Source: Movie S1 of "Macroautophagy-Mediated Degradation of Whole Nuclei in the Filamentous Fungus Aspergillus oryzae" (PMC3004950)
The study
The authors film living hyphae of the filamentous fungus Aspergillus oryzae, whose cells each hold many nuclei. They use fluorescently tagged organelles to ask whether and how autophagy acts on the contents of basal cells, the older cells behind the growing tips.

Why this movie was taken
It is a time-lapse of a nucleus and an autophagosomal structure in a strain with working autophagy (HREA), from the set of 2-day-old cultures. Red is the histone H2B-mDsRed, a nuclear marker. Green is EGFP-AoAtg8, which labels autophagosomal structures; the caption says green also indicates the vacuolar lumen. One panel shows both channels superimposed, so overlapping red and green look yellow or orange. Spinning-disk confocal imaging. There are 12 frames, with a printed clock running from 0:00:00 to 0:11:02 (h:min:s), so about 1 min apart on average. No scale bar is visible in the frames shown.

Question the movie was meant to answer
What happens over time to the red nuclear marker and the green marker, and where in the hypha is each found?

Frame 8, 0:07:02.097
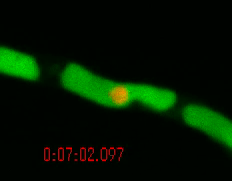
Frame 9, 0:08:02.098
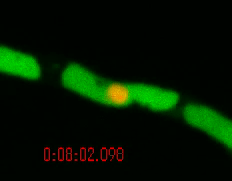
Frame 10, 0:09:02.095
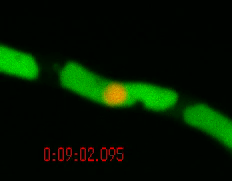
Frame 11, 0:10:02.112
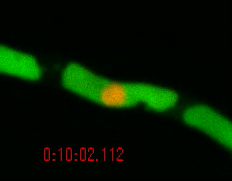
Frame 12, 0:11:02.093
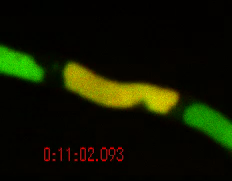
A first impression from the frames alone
Chromatin marker is held for at least three minutes after apparent delivery, leaks slowly, then empties within a minute. In the frames, the H2B body persists from 7:02 to 10:02 while a haze builds in the lumen, then it is gone and the lumen is filled at 11:02. Established knowledge: soluble protein crosses such distances in seconds, so diffusion is not the limit. Inference: a slow barrier-opening or chromatin-solubilising step is followed by collapse past a threshold, such as failure of the nuclear envelope. DsRed-type tags resist proteolysis, so this times the release of the tag, not DNA loss.

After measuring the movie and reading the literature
Swallowed nucleus turns green before losing its histone
In the one event filmed, a nucleus delivered into a fungal vacuole lost its green wrapping and took on nearly the vacuole's own green within about a minute, yet kept its tagged histone as a compact ball for three more minutes, leaked roughly a third of it, and then lost the rest within one minute.

This is one event (1 of 1) in one movie. No repeat, z-stack, raw data, envelope or DNA label is available, so the order is seen but its cause is untested.

A nucleus wrapped in a giant autophagosome is delivered to a vacuole. The first reader saw its histone body persist from 7:02 to 10:02 while haze built up, then vanish by 11:02, and inferred a slow barrier followed by collapse.

The observation holds, with its size corrected. The body is present in 4 of 4 frames from 7:02 to 10:02 and gone at 11:02. Each frame appears to have been contrast-stretched separately and clipped, so the final flood of red is overstated. With neighbouring vacuoles as a reference within each frame, haze is absent at 6:02 and 7:02, doubtful at 8:02 and clear at 9:02 and 10:02. About 37% of the marker was out by 10:02, with a range of 20-60%. The last step was still abrupt: under 2% remains as a compact body, judged with artificial bodies as positive control, whereas a constant rate predicts 26-73%. Gradual speeding-up before that is not established. Loss of focus is unlikely, because only the merged lumen, and all of it, turned red.

The green channel adds something new. Through 6:02 the core of the nucleus is at 0.32-0.41 of lumen green. One frame later the ring is gone and the core is at 0.89, then 0.87-0.96, while red stays compact. A simulated body that still excluded vacuolar EGFP reaches 0.47 at the measured width, and 0.64 in the most lenient case. I infer that the wrapper was open to EGFP-sized protein within about a minute, and that the nucleus itself then held the histone. EGFP shed from the wrapper and trapped inside is not excluded. Since nuclear pores pass EGFP-sized protein (established knowledge), chromatin binding and an intact envelope cannot be told apart. Envelope failure remains a guess, and swelling is only suggestive. The movie times release of the tag, not DNA loss.

The paper reports ring loss followed by dispersal, and Fig 2B shows 7 and 11 min, so the lag itself is in print. Leak, abruptness and green entry are not described. The Aoatg15 deletion shows that the lipase is needed, consistent with membrane opening coming first, but not which step is slow. The 2024 follow-up, in the parts I read, uses fixed cells and processing assays. Nine searches showed no report of the order seen here.

Faster z-stacks at fixed display, over many events, with envelope and DNA markers would decide.

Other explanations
1. Display scaling turns a smooth leak into a collapse. Partly true: the 9-fold jump is about 1.7- to 2.7-fold after correction. As the whole explanation about 10%: under 2% remains where a constant rate predicts 26-73%.
2. The body left focus at 11:02. Against: the entire merged lumen, and only that vacuole, becomes red, with red/green 0.92-1.05 along it. About 3%.
3. Haze present before fusion, or green bleed-through. Excess over neighbours is -2.1 at 6:02 and 0.3 at 7:02. Clipping could hide a small amount, so the 8:02 value is doubtful. About 5%.
4. The autophagic-body membrane is the slow step (usual Atg15 step). For: deletion of Aoatg15 abolishes dispersal. Against: green in the core and no visible ring by 7:02. About 20%.
5. Green over the body is lumen above or below it, or colour cross-talk. Simulation reaches 0.64 at most against 0.87-0.96; the core was dark in frames 1-7 with equally bright displayed red and the same codec. The simulation assumes a round hypha and a guessed blur. About 15%.
6. The green is Atg8-EGFP shed from the inner membrane and trapped inside. Not excluded; it would have to match lumen brightness by chance. About 10%.
(Rivals 4-6 overlap and are not additive.)

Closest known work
Nearest: PMC3004950 (source, opened): same event, ring loss then dispersal. Left as new: green entry before histone loss, the estimated partial leak, the abrupt last step, and hence where the delay lies.
PMC11335778 (2024 follow-up, opened: first part, keyword passages, Discussion): whole nuclei inside autophagic bodies accumulate in the Aoatg15 deletion, by fixed-cell fluorescence, EM and H2B-EGFP processing. Same pathway step; no live release timing in the parts read.
PMC3386919 (yeast late nucleophagy, keyword passages): diffuse nuclear reporter in the vacuole, scored over hours of starvation; not one whole nucleus followed.
PMC10453639 (yeast Atg15, abstract; timing words gave no match): Atg15 needed for lysis of autophagic bodies.
PMC6138659 (NETosis, keyword passages): chromatin swelling ruptures the envelope; analogy only.
PMC7139740, PMC8303533, PMC13201548: seen in search results, not opened.

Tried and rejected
Comparing brightness between frames: rejected, frames appear separately stretched and clipped. A check body centres, areas and core values: contaminated by the printed clock, redone in a check. Total red as a conservation test: unusable.
Against my reading: (a) my first simulation statement, 'at most 0.4 for every blur tried', came from bodies of 20-25 px, larger than the 16.9 px body at 7:02; with smaller bodies and wider hyphae the limit rises to 0.47 (measured width) or 0.64 (worst corner). (b) A gradual acceleration before the last step is not established. (c) Volume uncertainty widens the 37% release to 20-60%. (d) The gain-corrected last rise, about 1.7-fold, is below the 2.7-fold that conservation asks for, though poorly constrained. (e) The residual limit is 2%, not 1%: 1% was missed at 1 of 3 positions, and a spread-out remnant would be missed. (f) Widening from 16.9 to 22.4 px starts from an unusually small frame that may be off focus, ends only about 10% above the 20.4 px start, and its rim softens; swelling is suggestive only. (g) A slight green dip (0.87-0.89) remains in 3 of 4 frames, so filling may be incomplete.
Nine literature searches showed no title or opening reporting this sequence.

